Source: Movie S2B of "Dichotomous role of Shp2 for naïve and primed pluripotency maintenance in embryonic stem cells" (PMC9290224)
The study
The authors deplete or inhibit Shp2 (gene Ptpn11), which acts in signalling downstream of the cytokine LIF, in mouse embryonic stem cells and test what this does in naïve and primed culture conditions.

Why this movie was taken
It is one of four matching movies comparing wild-type and Shp2-knockdown (KD) cells, each in LIF+2i or in LIF only. This one shows KD cells in LIF+2i, the standard naïve medium: LIF plus inhibitors of Mek1 and Gsk3β. The cells are the OG2 line with stable Ptpn11 shRNA. Green is GFP driven by an Oct4 promoter lacking its proximal enhancer, used as a reporter of the naïve state. Single panel, live fluorescence imaging on a JuLi Stage, one image per hour; the printed clock runs from 0 to 57 h in the usable frames (70 h is printed as the total). Scale bar 250 µm.

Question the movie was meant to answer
How do the GFP signal, number, size and shape of KD cells or colonies behave over time in LIF+2i?

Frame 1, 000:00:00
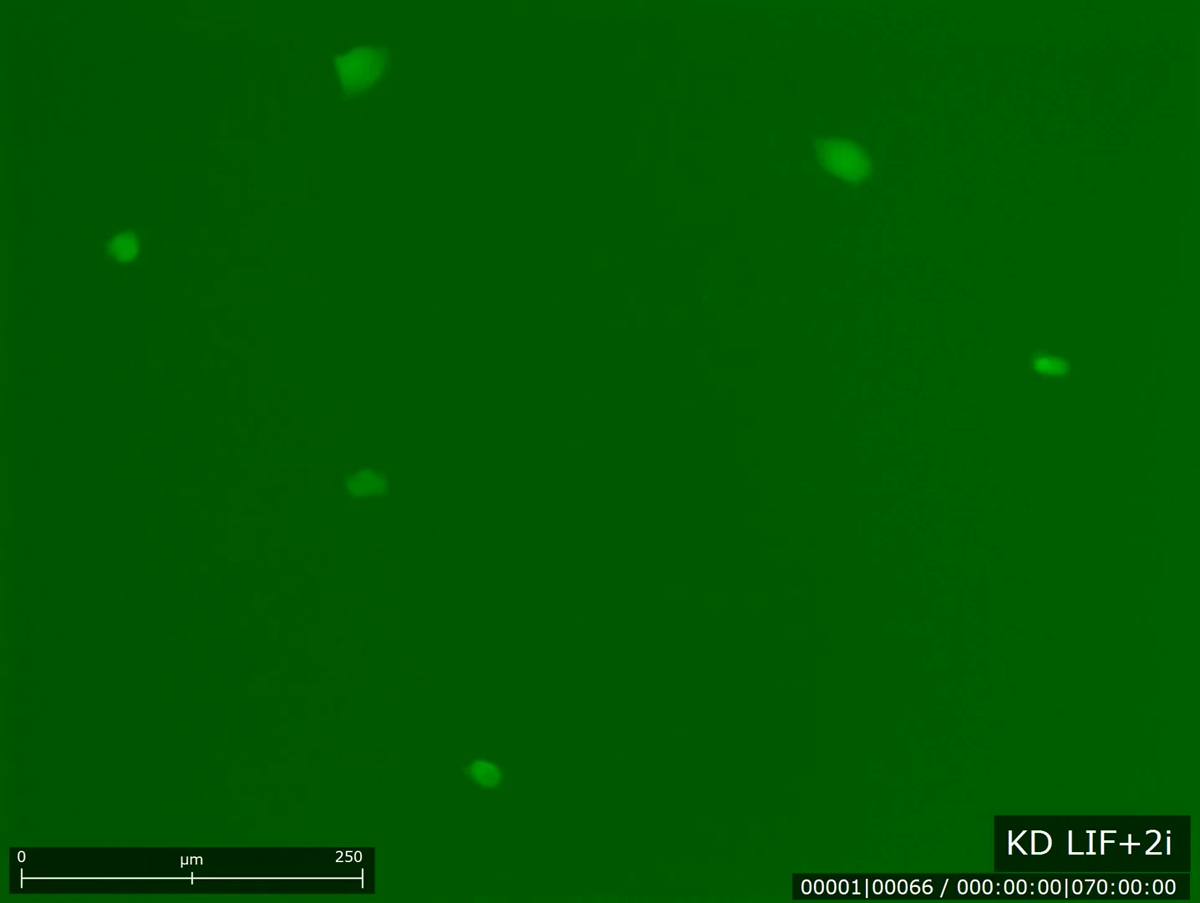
Mouse embryonic stem cells in LIF+2i are held in the naïve state by converging signals. LIF acts through gp130 and Jak to activate Stat3, the Mek1 inhibitor blocks the Erk signalling that primes cells for differentiation, and Gsk3β inhibition stabilises β-catenin and so relieves Tcf3 repression of naïve genes. Shp2 is known from other work to bind activated gp130, promote Ras–Erk signalling and restrain Stat3. Depleting it should therefore favour self-renewal, but with Mek already inhibited its Erk arm has little left to control, so this movie asks how knockdown cells grow and hold their identity when the medium already protects them. Without the proximal enhancer, the Oct4 reporter depends on the distal enhancer, which is the one used in naïve cells.

The knockdown cells start sparse and GFP-positive: six separate, unevenly bright sources show the naïve reporter is on, though any cells without GFP would be invisible. The smaller ones, roughly 25 µm across, are probably single cells or pairs; the two largest, about 35–40 µm, may be small clumps or flattened cells, since their angular outlines suggest attachment and spreading. None is yet a domed, multicellular colony. Because GFP is long-lived, this brightness partly reflects earlier promoter activity.

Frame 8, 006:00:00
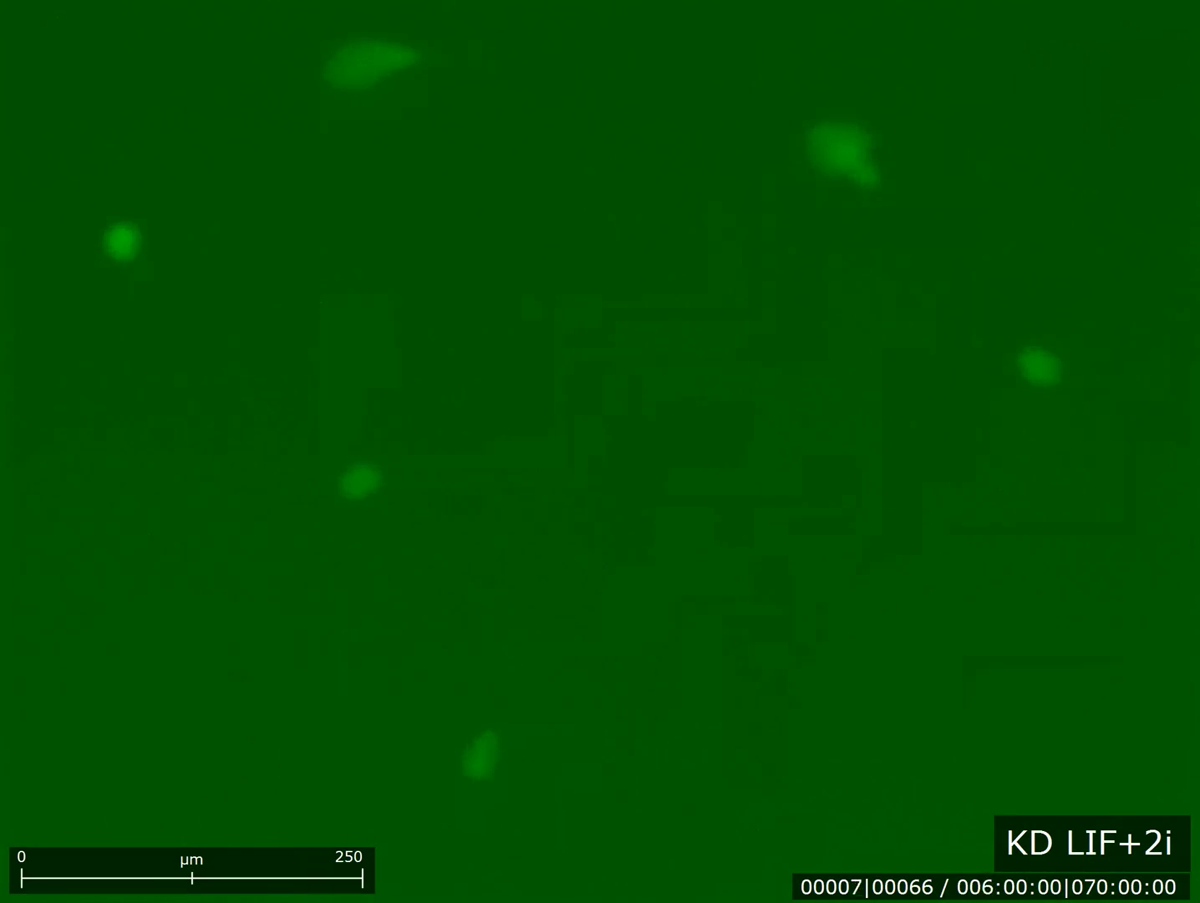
The knockdown population seems to be dividing already while it attaches. The top unit passes through what looks like a complete mitosis: its flat, angular body, about 33 × 28 µm, rounds to about 23 × 20 µm by 1 h, resolves into two touching round bodies about 16 µm across by 2 h, and re-spreads by 3 h. Its peak brightness nearly doubles while its total GFP rises only about 15%, so the same protein is packed into thicker cells and the promoter need not have switched. A flattened pair contracting briefly would look similar without a nuclear marker. The left-hand unit also shows two bodies at 2 h, one smaller and dimmer, but is a single compact body again at 3 h, so division there is less certain.

The top unit then spreads and by 5 h extends a tail, reaching roughly 90 µm before partly shortening. The upper-right unit becomes lobed around 5 h, suggesting protrusions or several cells shifting, and the lowest cell elongates from about 27 to 38 µm. Protrusion thus persists despite Shp2 depletion, although in podocytes Shp2 is needed for focal adhesions to mature (PMC9468603). All six units remain. The general dimming accompanies softer focus and lower background, so it does not show naïve-state loss.

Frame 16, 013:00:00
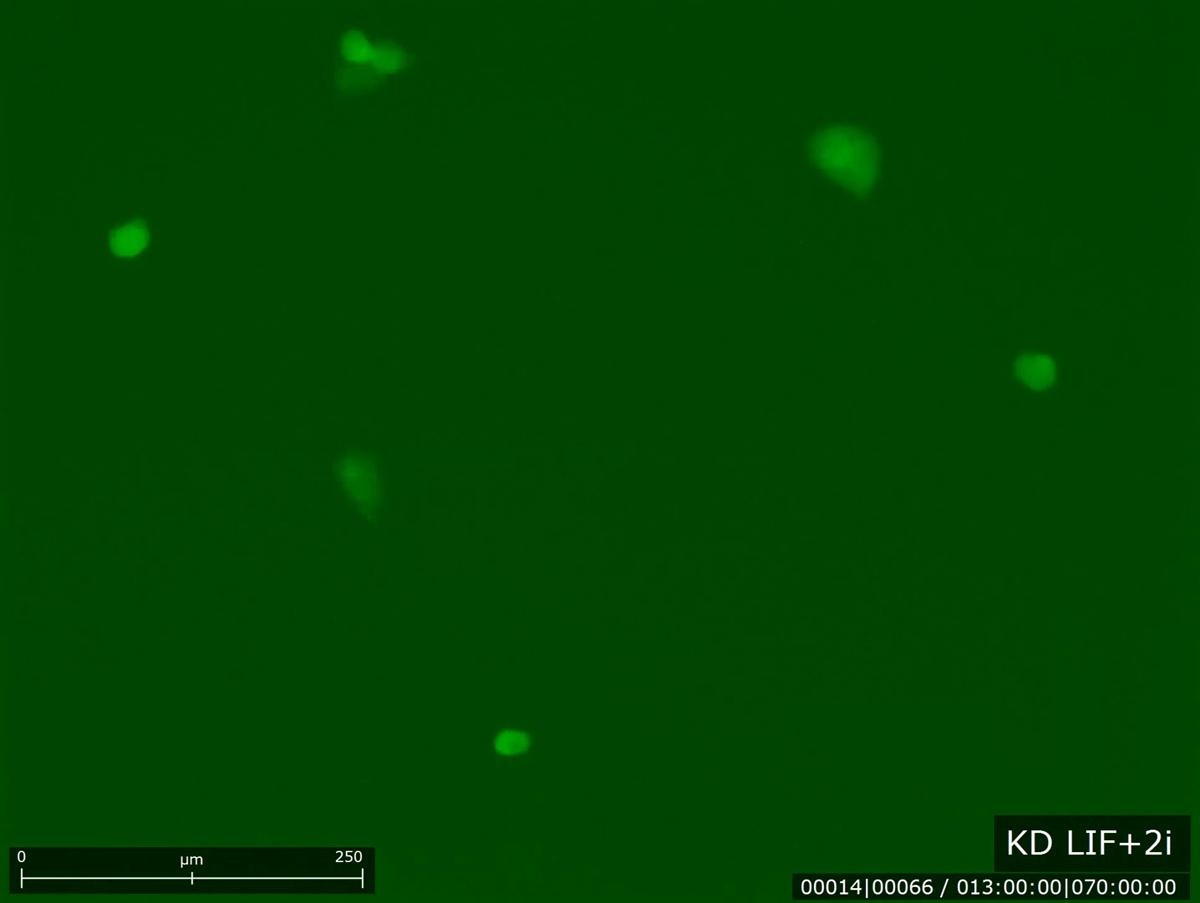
The top knockdown unit now gives a second sign of multiplication. It stays broadly spread until 11 h, but by 12 h it has resolved into two bright, rounded bodies about 20 µm across, which touch at 13 h. A dimmer, thin portion trails at 12 h and lies beneath them at 13 h. One daughter of the 2 h pair dividing while its sister stays flat would look like this, although neighbours contracting apart or a retracting lamella would too. The ten-hour spacing would be a plausible cell cycle: 11–14 h is reported for mouse ES cells in serum and LIF, with conflicting values in 2i (PMC6541595).

The lowest cell retracts its elongated body by 8 h, trails a short tail at 10 h and then stays compact while shifting roughly 25 µm. Rounding this prolonged outlasts a typical mitosis, so weaker adhesion with stronger cortical contraction is likelier. The faint central cell instead extends by 13 h.

All six units remain GFP-positive. Sharper focus explains part of their brighter look, but each unit's total GFP above background has reached about 1.7–2.3 times its starting value. The cells are therefore probably still making reporter as they grow, which is not the same as promoter induction.

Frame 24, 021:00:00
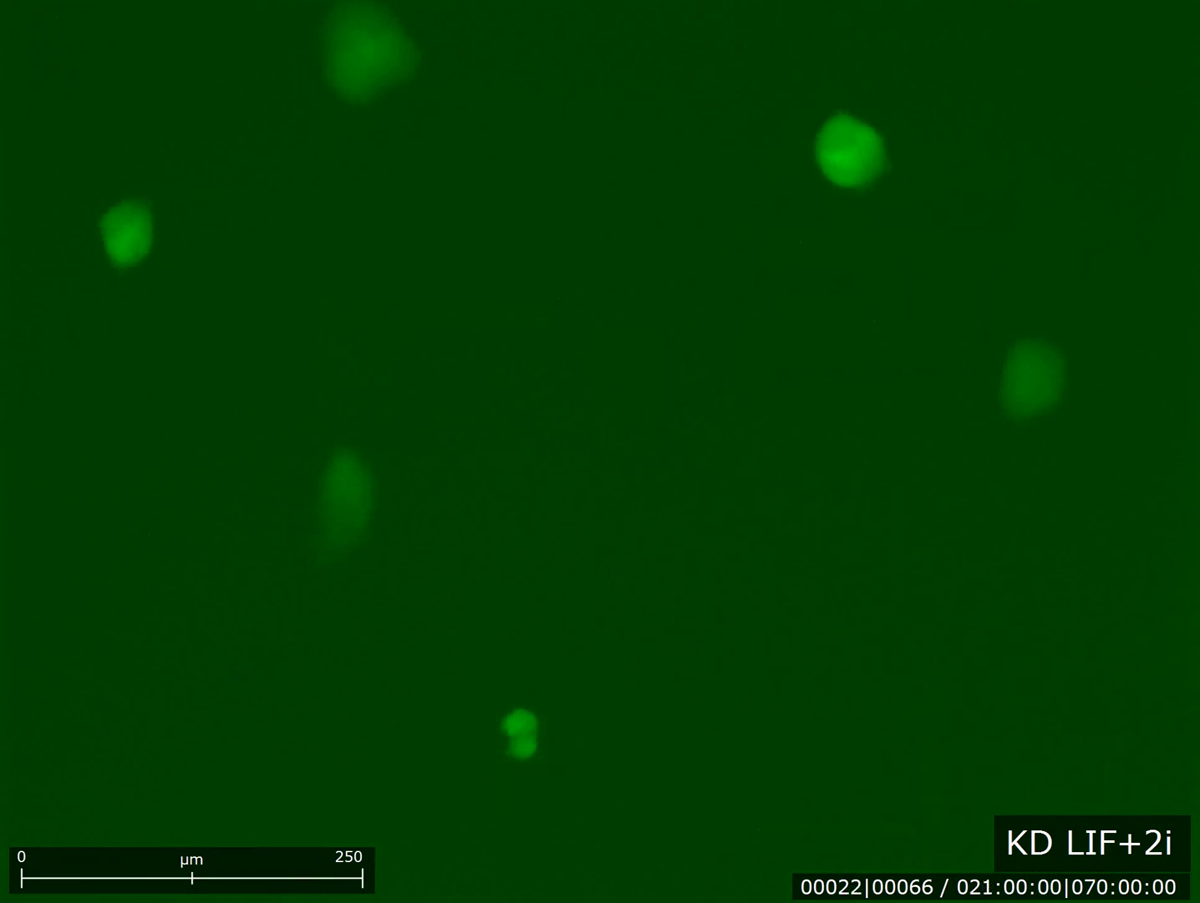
The knockdown cells are multiplying in place, and some groups are consolidating toward colonies. The lowest cell gives another probable division: it is a single oval body at 20 h, after extending and retracting a tail, and becomes two touching bodies, about 21 and 17 µm, by 21 h. Its much earlier rounding was therefore probably not this mitosis.

The two bodies of the top unit merge back into a broad, dim sheet within an hour. Daughters re-spreading after mitosis would do this, though temporary contraction remains possible. The right-hand cell also turns lobed at 14 h and then spreads to about 45 × 60 µm, perhaps having divided too. The left-hand unit stretches to nearly 60 µm behind a tapering process at 15–18 h, then pulls back into a broader oval.

The upper-right unit shows several bright lumps at 16–17 h, supporting a multicellular clump, then rounds up and brightens over a footprint that grows only slightly. This looks like compaction, probably through E-cadherin adhesion and cortical tension, with GFP stacked in a thicker colony. The dim units are flatter or out of focus, so they do not demonstrate loss of naïve identity. All six retain reporter, and their total GFP is now about 2.6–4.2 times its starting value.

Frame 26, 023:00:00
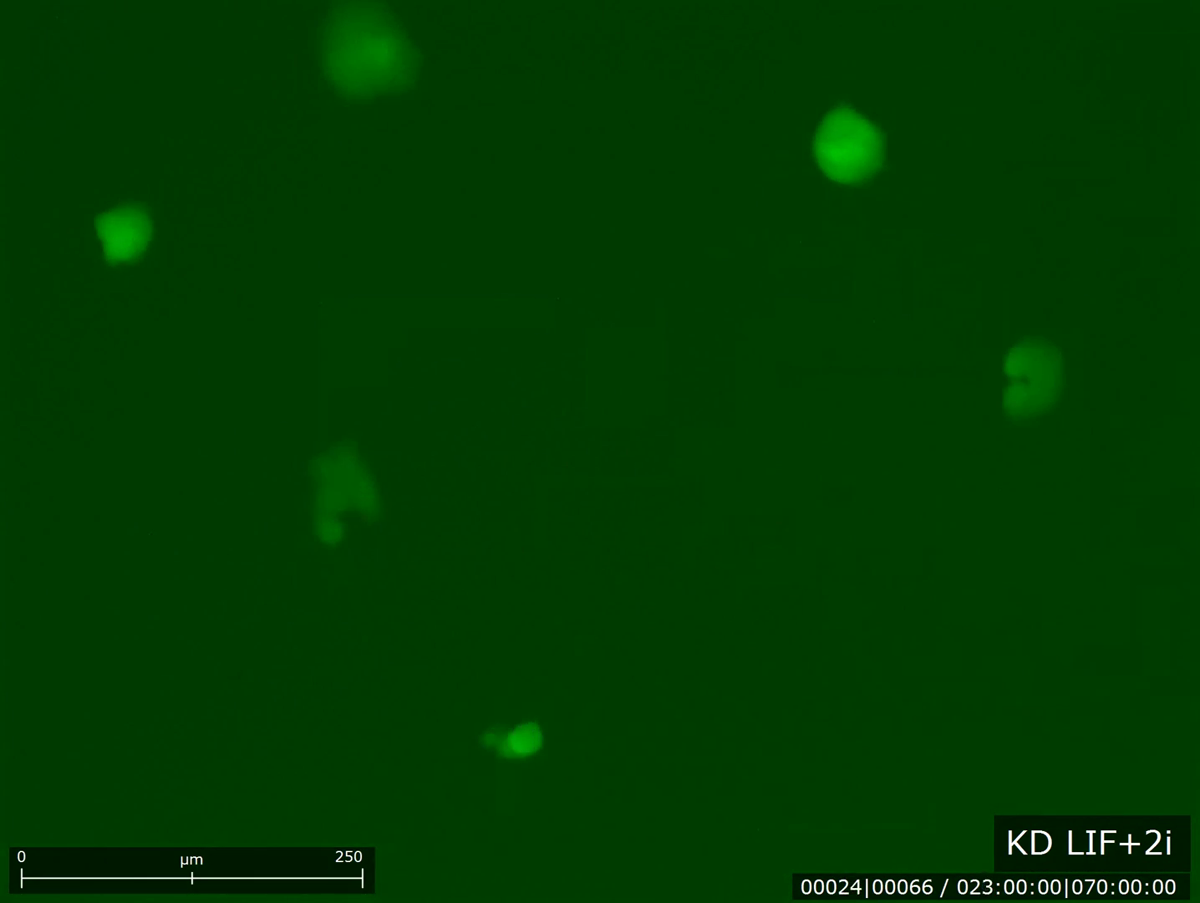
The knockdown groups are changing shape within hours, probably through a mix of division, adhesion and protrusion. At the lowest site, the two bodies draw together into one compact mass, about 28 µm across, by 22 h. By 23 h a round, bright body carries a dimmer process ending in a small swelling. Sisters could re-adhere and one then spread, but a single lobed cell could do the same, so the division I inferred at 21 h is now less certain.

The faint central unit resolves into several rounded bodies at 22 h, then mostly flattens by 23 h, leaving one round lobe beside a notch. This suggests several cells, perhaps with one rounding to divide; re-spreading argues against wholesale death, though small blebs cannot be excluded.

The right-hand unit, smooth at 22 h, shows two facing lobes around a cleft at 23 h, consistent with new daughters or local retraction. The compact upper-right colony barely changes, and all six units retain GFP.

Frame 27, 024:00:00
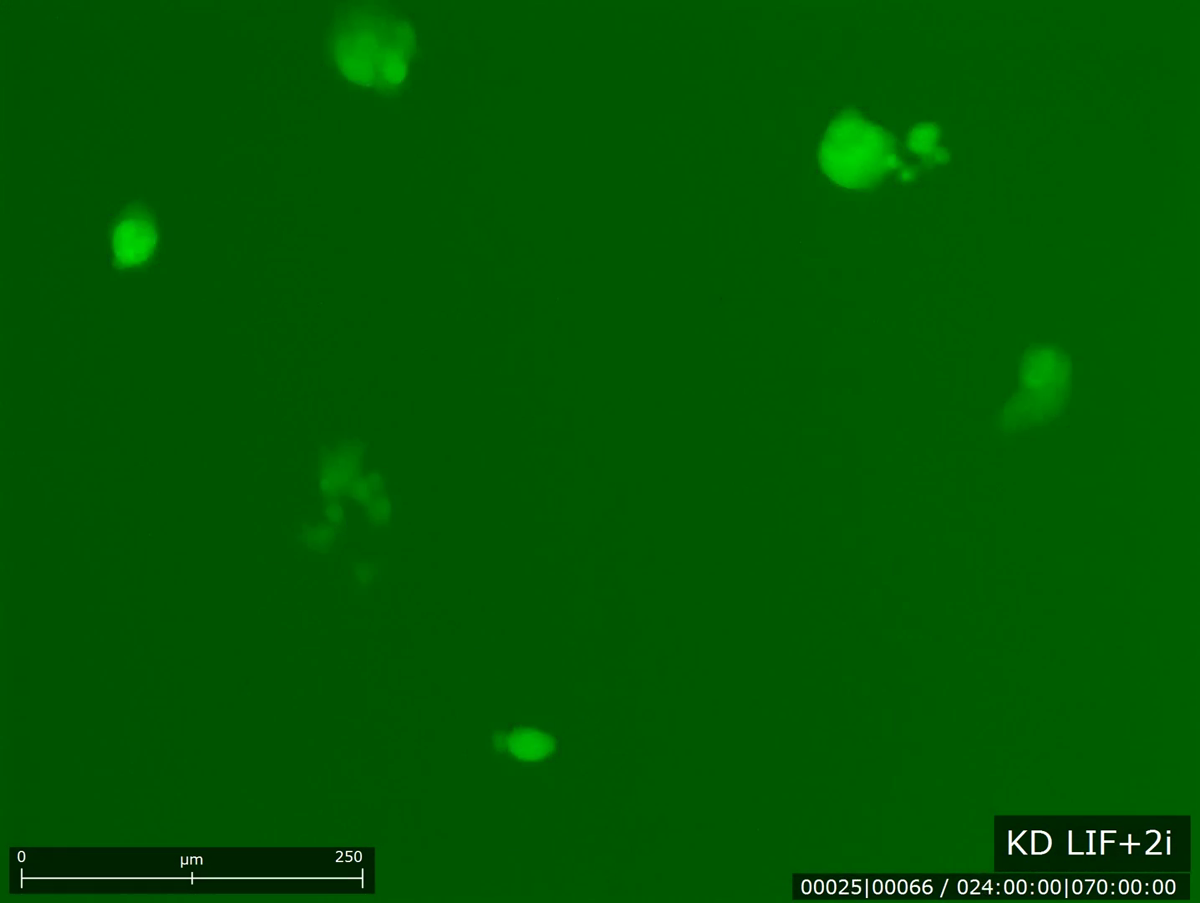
A new GFP-positive cluster appears within the hour beside the compact upper-right colony: one body about 22 µm across with fragments near 10 µm, smaller than whole cells. A cell blebbing or breaking up after extrusion would look like this, and apoptosis is common in cultured ES cells. However, the colony keeps its width of about 55 µm and loses none of its own GFP, while the cluster adds roughly a fifth to the local signal. A cell or small clump that drifted in and lodged there is therefore the likelier source.

The culture was probably disturbed in this hour. The background, falling until now, jumps back to its level at 0 h, and companion movies show a similar step at the same clock time, as expected from a medium change. That could carry in loose cells and make attached ones retract.

The faint central unit has broken into a ragged chain of dim pieces, one lying clear of the rest. My argument from re-spreading against its death is now weaker, although retracting cells joined by thin, unseen processes remain possible. The top unit resolves into several lobes, supporting a multicellular colony. The right-hand unit loses its cleft and extends a tail, so that cleft was not secure evidence of division. The raised signal is mostly background, with little jump in the cells' own GFP, so it does not show reporter induction.

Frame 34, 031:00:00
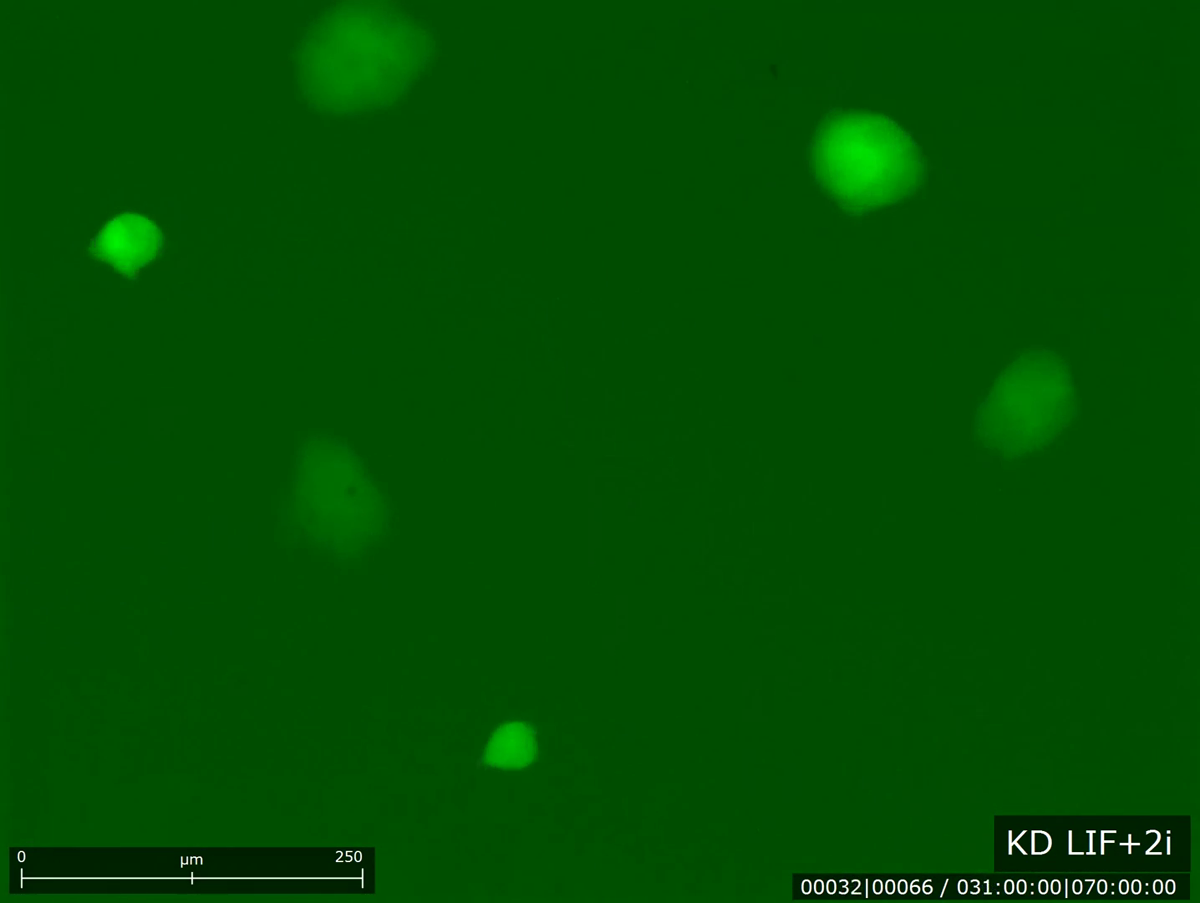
The knockdown colonies are consolidating, partly by taking in neighbouring cells. Beside the upper-right colony, the fragmented cluster becomes one smooth body about 24 µm across by 25 h, elongates by 28 h, touches the colony at 29 h and is absorbed into a rounded mass about 80 µm wide by 31 h. This makes my apoptosis reading unlikely: the fragments were probably reversible blebs on a living cell, or small pieces that were retracted or lost. E-cadherin adhesion, which holds mouse ES colonies together (PMC1762325), probably joined the cell, and cortical tension then smoothed the outline. The newcomer brought only about a seventh of the combined GFP, so this colony's growth is mostly its own, but not purely division.

The faint central unit also argues against death. Its ragged pieces become a ring around a gap at 25–26 h, which closes into a continuous patch by 28 h, so its cells probably re-spread and rejoined.

The top, right-hand and left-hand units enlarge, probably through proliferation plus spreading, though softer focus widens the dim ones. The lowest stays compact but keeps pace: its total GFP rises about 1.6–1.7-fold in these seven hours, like most of its neighbours. All six retain GFP, still unevenly, with no clear reporter loss.

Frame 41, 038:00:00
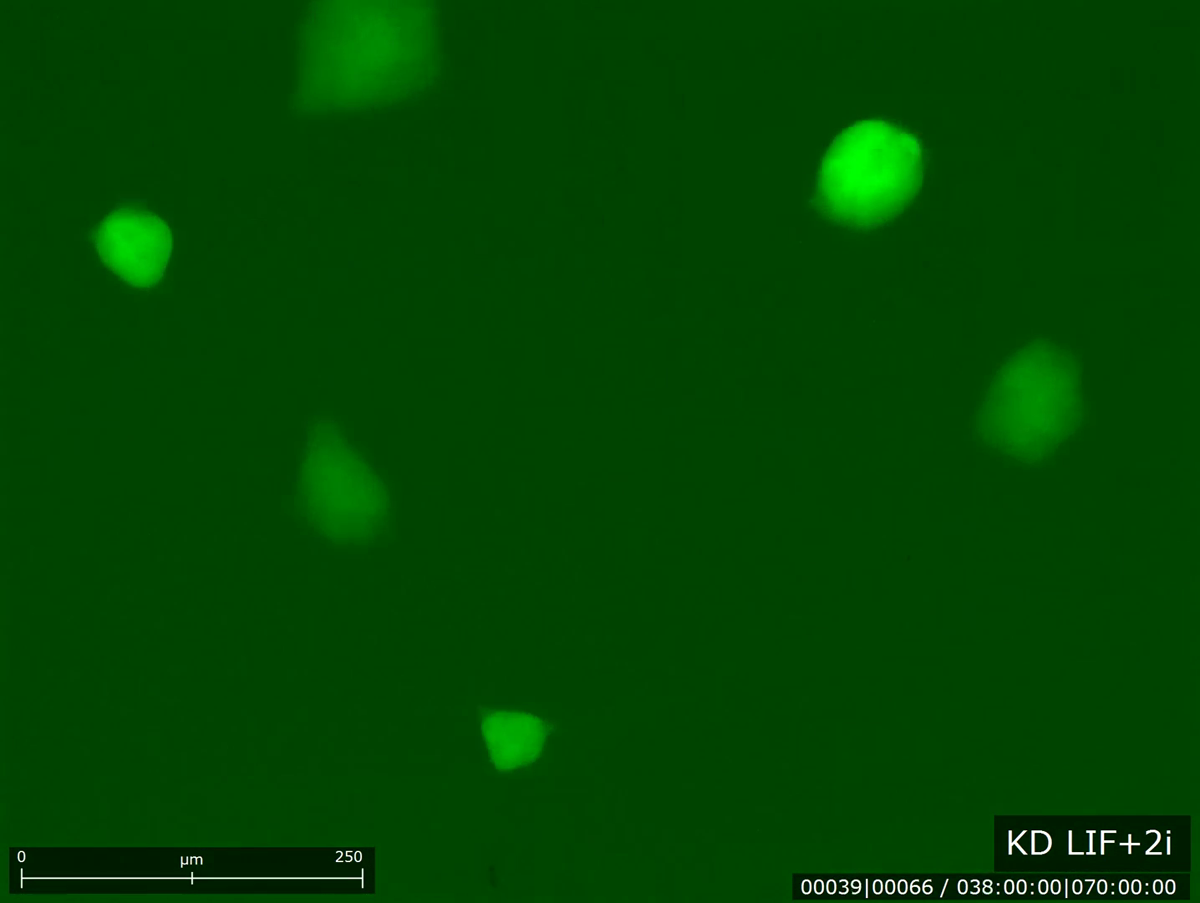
The knockdown colonies now grow mainly as cohesive units. The upper-right colony keeps its roughly 80 µm width for seven hours yet brightens while the background falls. It is probably thickening into a dome as cells divide and stack, although more GFP per cell would look the same; either way, it argues against reporter loss. A bright lump at its rim by 38 h may be one rounded surface cell.

The right-hand and top colonies each show a brighter body at 33 h, about 18 µm across in the right-hand one, which is no longer distinct by 36 h. This fits cells rounding for mitosis and re-spreading. Small bodies outside the top colony at 34 h could instead be blebs or a shed cell.

The left-hand unit fills out to about 60 µm, probably by proliferation. The lowest alternates between lobed, round and spiky before spreading slightly, so it remains adhesive and contractile. It still looks small, but its total GFP rises about 1.5-fold, as in its neighbours, so it is probably growing as a thick, compact colony. The central unit repeatedly forms marginal knobs, then smooths into a teardrop, which supports reversible blebbing or rounding rather than death.

